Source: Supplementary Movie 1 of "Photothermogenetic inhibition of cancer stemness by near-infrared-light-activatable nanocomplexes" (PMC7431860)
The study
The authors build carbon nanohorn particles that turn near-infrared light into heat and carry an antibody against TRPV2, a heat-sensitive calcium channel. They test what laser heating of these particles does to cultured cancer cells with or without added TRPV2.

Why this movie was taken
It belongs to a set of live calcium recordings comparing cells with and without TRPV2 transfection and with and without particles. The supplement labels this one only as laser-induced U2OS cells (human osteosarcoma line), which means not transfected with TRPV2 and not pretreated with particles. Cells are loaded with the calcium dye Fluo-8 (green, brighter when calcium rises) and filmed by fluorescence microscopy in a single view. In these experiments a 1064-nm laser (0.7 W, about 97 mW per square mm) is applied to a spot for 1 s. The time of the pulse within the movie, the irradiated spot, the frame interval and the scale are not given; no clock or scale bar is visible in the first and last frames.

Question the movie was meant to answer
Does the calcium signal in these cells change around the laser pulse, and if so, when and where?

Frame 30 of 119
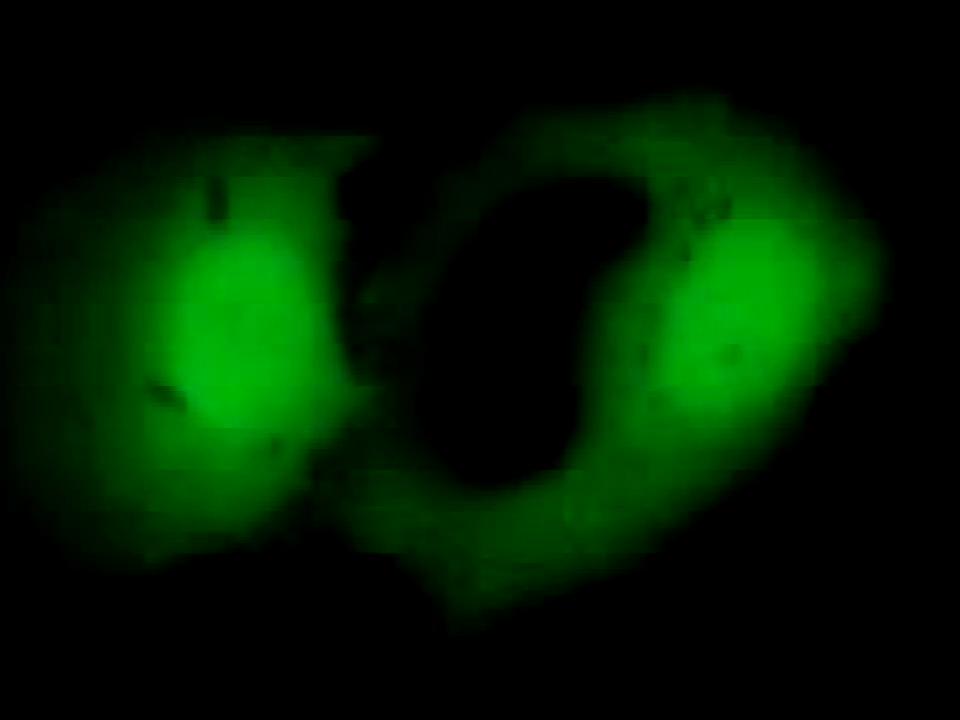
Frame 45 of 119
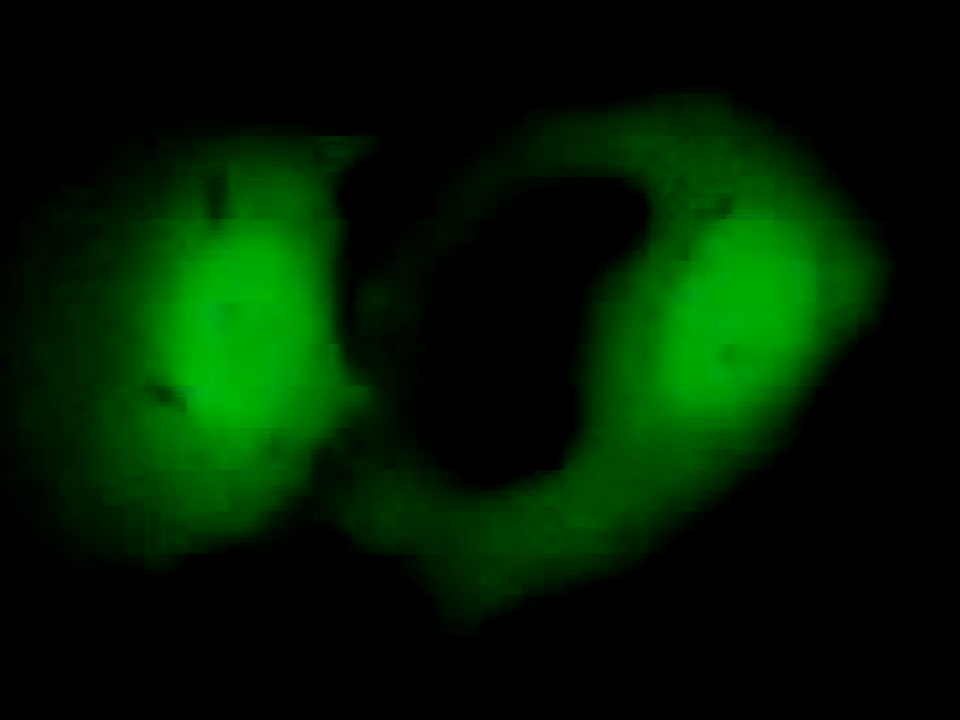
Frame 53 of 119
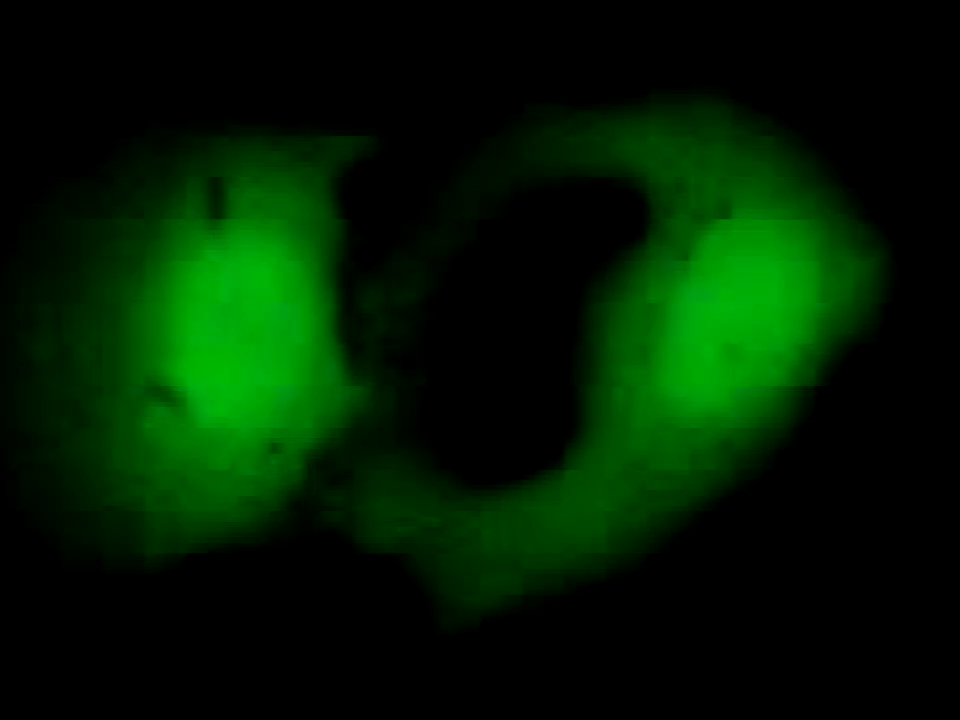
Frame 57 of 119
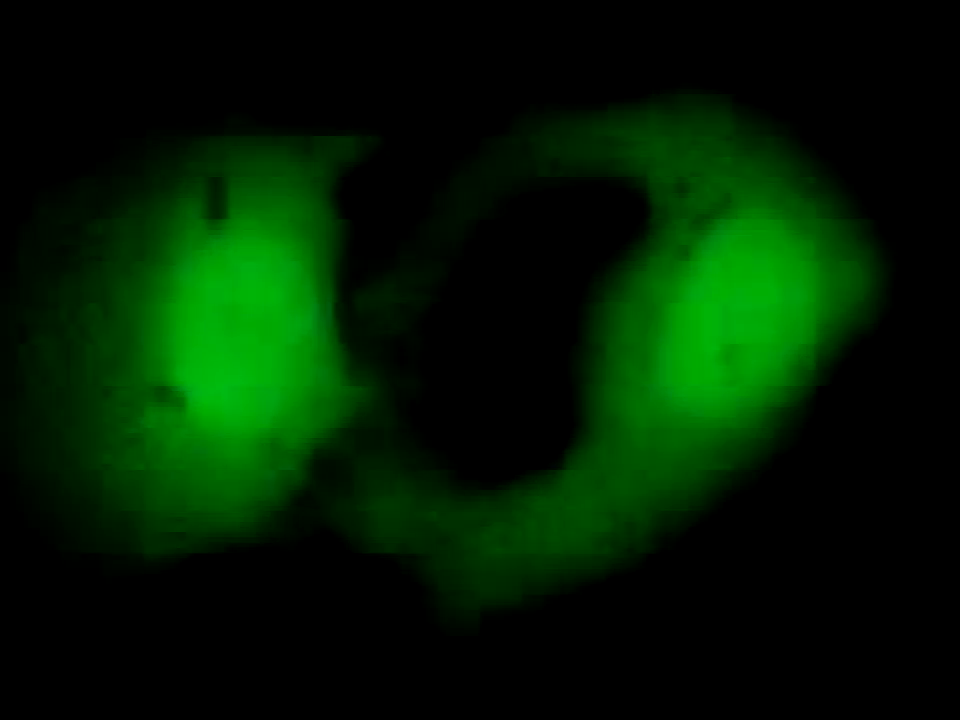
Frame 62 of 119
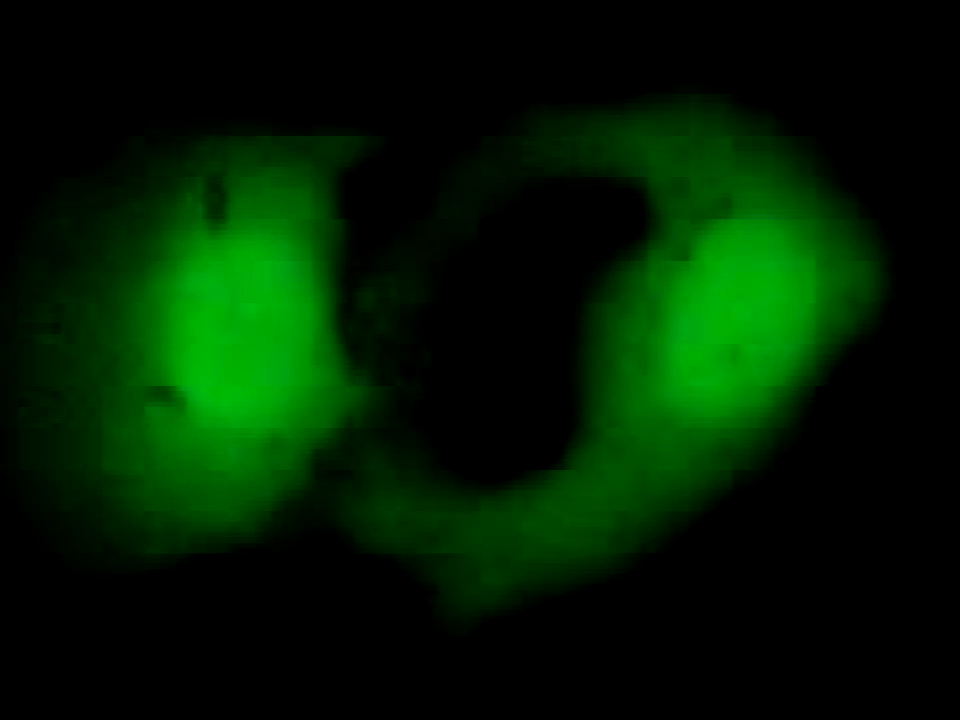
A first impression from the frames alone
The dim periods may be too deep and too square in time for bulk-water heating of the dye. In the notes' measurements, Fluo-8 in both cells falls by nearly 2% within about 6 frames, stays low, then regains most of the loss around frames 52 to 53 and nearly all by frame 57. The second dip behaves similarly. The notes favour dye warming, but the stated laser numbers strain that reading. Dividing 0.7 W by 97 mW per square mm gives a spot of about 7 square mm, roughly 3 mm wide. With the weak absorption of water at 1064 nm (about 0.1 to 0.15 per cm), 1 s would heat water by only a few tenths of a degree. The fluo-4 figure in the notes (about 15% over 15 degrees) would need about 2 degrees for a 2% loss. A millimetre-wide warmed volume should also warm as a ramp and cool over seconds, not as a plateau that ends within a few frames. Possible explanations are a much tighter or hotter spot than stated, heating of an absorbing surface near the cells, a thermal focus shift, a lamp or camera-gain change tied to the laser, or a direct optical effect on the dye. This is an order-of-magnitude inference: the frame interval is unknown, and the 1 s scale comes from assuming that each dip is one pulse.

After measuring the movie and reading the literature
Laser heat briefly dims the calcium dye
In two cells without particles or added channel, both of two brief dimmings last about as long as the stated 1-second laser pulse and look like local warming by a beam narrower than the paper's numbers imply, and in the repeated-pulse movie all six dim periods are also 1 second long, suggesting that frames labelled laser OFF may be laser-on.

The cause cannot be tested here: there is no temperature reading, beam profile, laser trigger or calcium-insensitive dye. What follows separates what is seen from what is inferred.

Seen: in Movie 1 both of two untransfected, particle-free cells lose 1.5-1.8% of Fluo-8 signal in both of two dips and regain it, with window scatter of 0.1-0.4%. Drift and focus do not explain it: sharpness is unchanged, whereas artificial blur costing only 0.5% would remove over a third of fine detail.

The time scale can be inferred. Fig. 2d shows the Movie 4 rise and step at about 1.65 and 2.55 s, and they lie at file frames 41 and 64, so playback is about 25 frames per second. Each dip then lasts 0.97 s, the stated pulse length.

The dips are not square: a fast step is followed by a slower part. For 6 of 6 particle-free cell-dips (Movies 1 and 3) a heated water column fits best at a radius of 0.05-0.2 mm; the 1.5 mm implied by 0.7 W and 97 mW/mm2 fits 2.3-3.4 times worse. A wide beam would warm water by about 0.4 K, in keeping with the paper's own PBS images; a narrow one by up to a few K, enough if Fluo-8 behaves like fluo-4. The reader was right that the stated spot cannot do it, but this does not exclude water warming by a tighter beam.

Evidence against: 2 of 3 particle-treated cells change as a near-step, so one beam radius does not fit all; a simple exponential fits almost as well; the dip does not weaken away from the cross; and unexplained upward blips precede 5 of 6 dips examined. A hot surface, a small gain change or a minor fall in calcium remain possible.

The dip recurs in 4 of 5 other movies and is larger where particles are present, though these are display values from different cells.

The paper says the laser did not alter fluorescence in these controls, yet Fig. 2d plots a dip for particle-treated controls. Thermal dimming of calcium dyes is known, so the Movie 1 finding is ordinary.

More interesting is Movie 6: 6 of 6 troughs last 0.96-1.04 s and the bright phases 1.68-2.20 s, yet Supplementary Fig. 4 labels bright frames ON. The labels may be reversed, and much of the repeated response may be release from dimming above one sustained rise. But trough depth grows across pulses and signal rises within the first, so calcium changes take part. Trigger logs or an inert dye would decide.

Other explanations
1. Heating of an absorbing surface near the cells (about 20%): similar kinetics, not separable here.
2. Real fall in calcium, e.g. heat-enhanced SERCA uptake as argued in PMC9371657 (about 10% as main cause): the fast step at both pulse edges in both cells argues against; a minor share is possible, more so in Movie 6, where troughs keep changing and deepen over pulses 1-6.
3. Thermal lens or focus shift, cf. PMC13557455 (about 8%): no sharpness loss in Movies 1 and 3; Movie 2 has drift and a small sharpness change after the pulse, so it is weaker evidence.
4. Lamp or camera gain tied to the laser (about 7%): the near-step in 2 particle-treated cells and lack of spatial fall-off fit it; the slow component in particle-free cells and larger dips with particles do not.
5. Direct optical effect on the dye (about 3%): predicts no slow part.
6. Bleaching, drift, codec: excluded as main cause by recovery, registration and 1-s recurrence in 5 files.
Numbers overlap with the main explanation and need not sum to 100.

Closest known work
Nearest: PMC9371657 (opened, passages): infrared heat pulses on fluo-4-loaded HEK293 cells; signal falls in heating and changes on recooling; warming in under 100 ms; discusses fluo-4 thermal quenching and SERCA. Differs: 1455 nm, other dye and cells.
PMC5700206 (opened): 1064-nm heating of water, about 1 C per 100 mW rule, log profile, glass heat sink; no dye.
PMC10871046 (opened): thermal quenching confounds calcium imaging in focused ultrasound.
PMC13557455 (opened): infrared pulse, sharp fluorescence fall ascribed to thermal lensing; supports a rival.
PMC5768725 (opened in part): TRPV1-CuS photothermal, Fluo-3; no quenching in passages read.
PMC7431860: source.
Left as new: only that this study's controls carry the effect, and that Movie 6's troughs are pulse-length.

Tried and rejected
Linear ramp with length 0.7-1.3 s: poor (residual 0.004-0.010 against 0.0012-0.0019). Square dip with one exponential: nearly as good (0.0014-0.0021), so the log law is preferred only slightly. A single beam radius for all movies: rejected, particle-treated cells are faster in 2 of 3. Fall-off with distance from the cross: none in Movie 1, reverse in Movies 2 and 3 (display compression or thickness suspected, untested). Drift, blur, repeated frames: measured, do not explain Movie 1. Movie 2 maps are contaminated by steady sideways drift (about 2.7 half-size pixels). Upward blips before dips: present in 5 of 6 events, no explanation found.

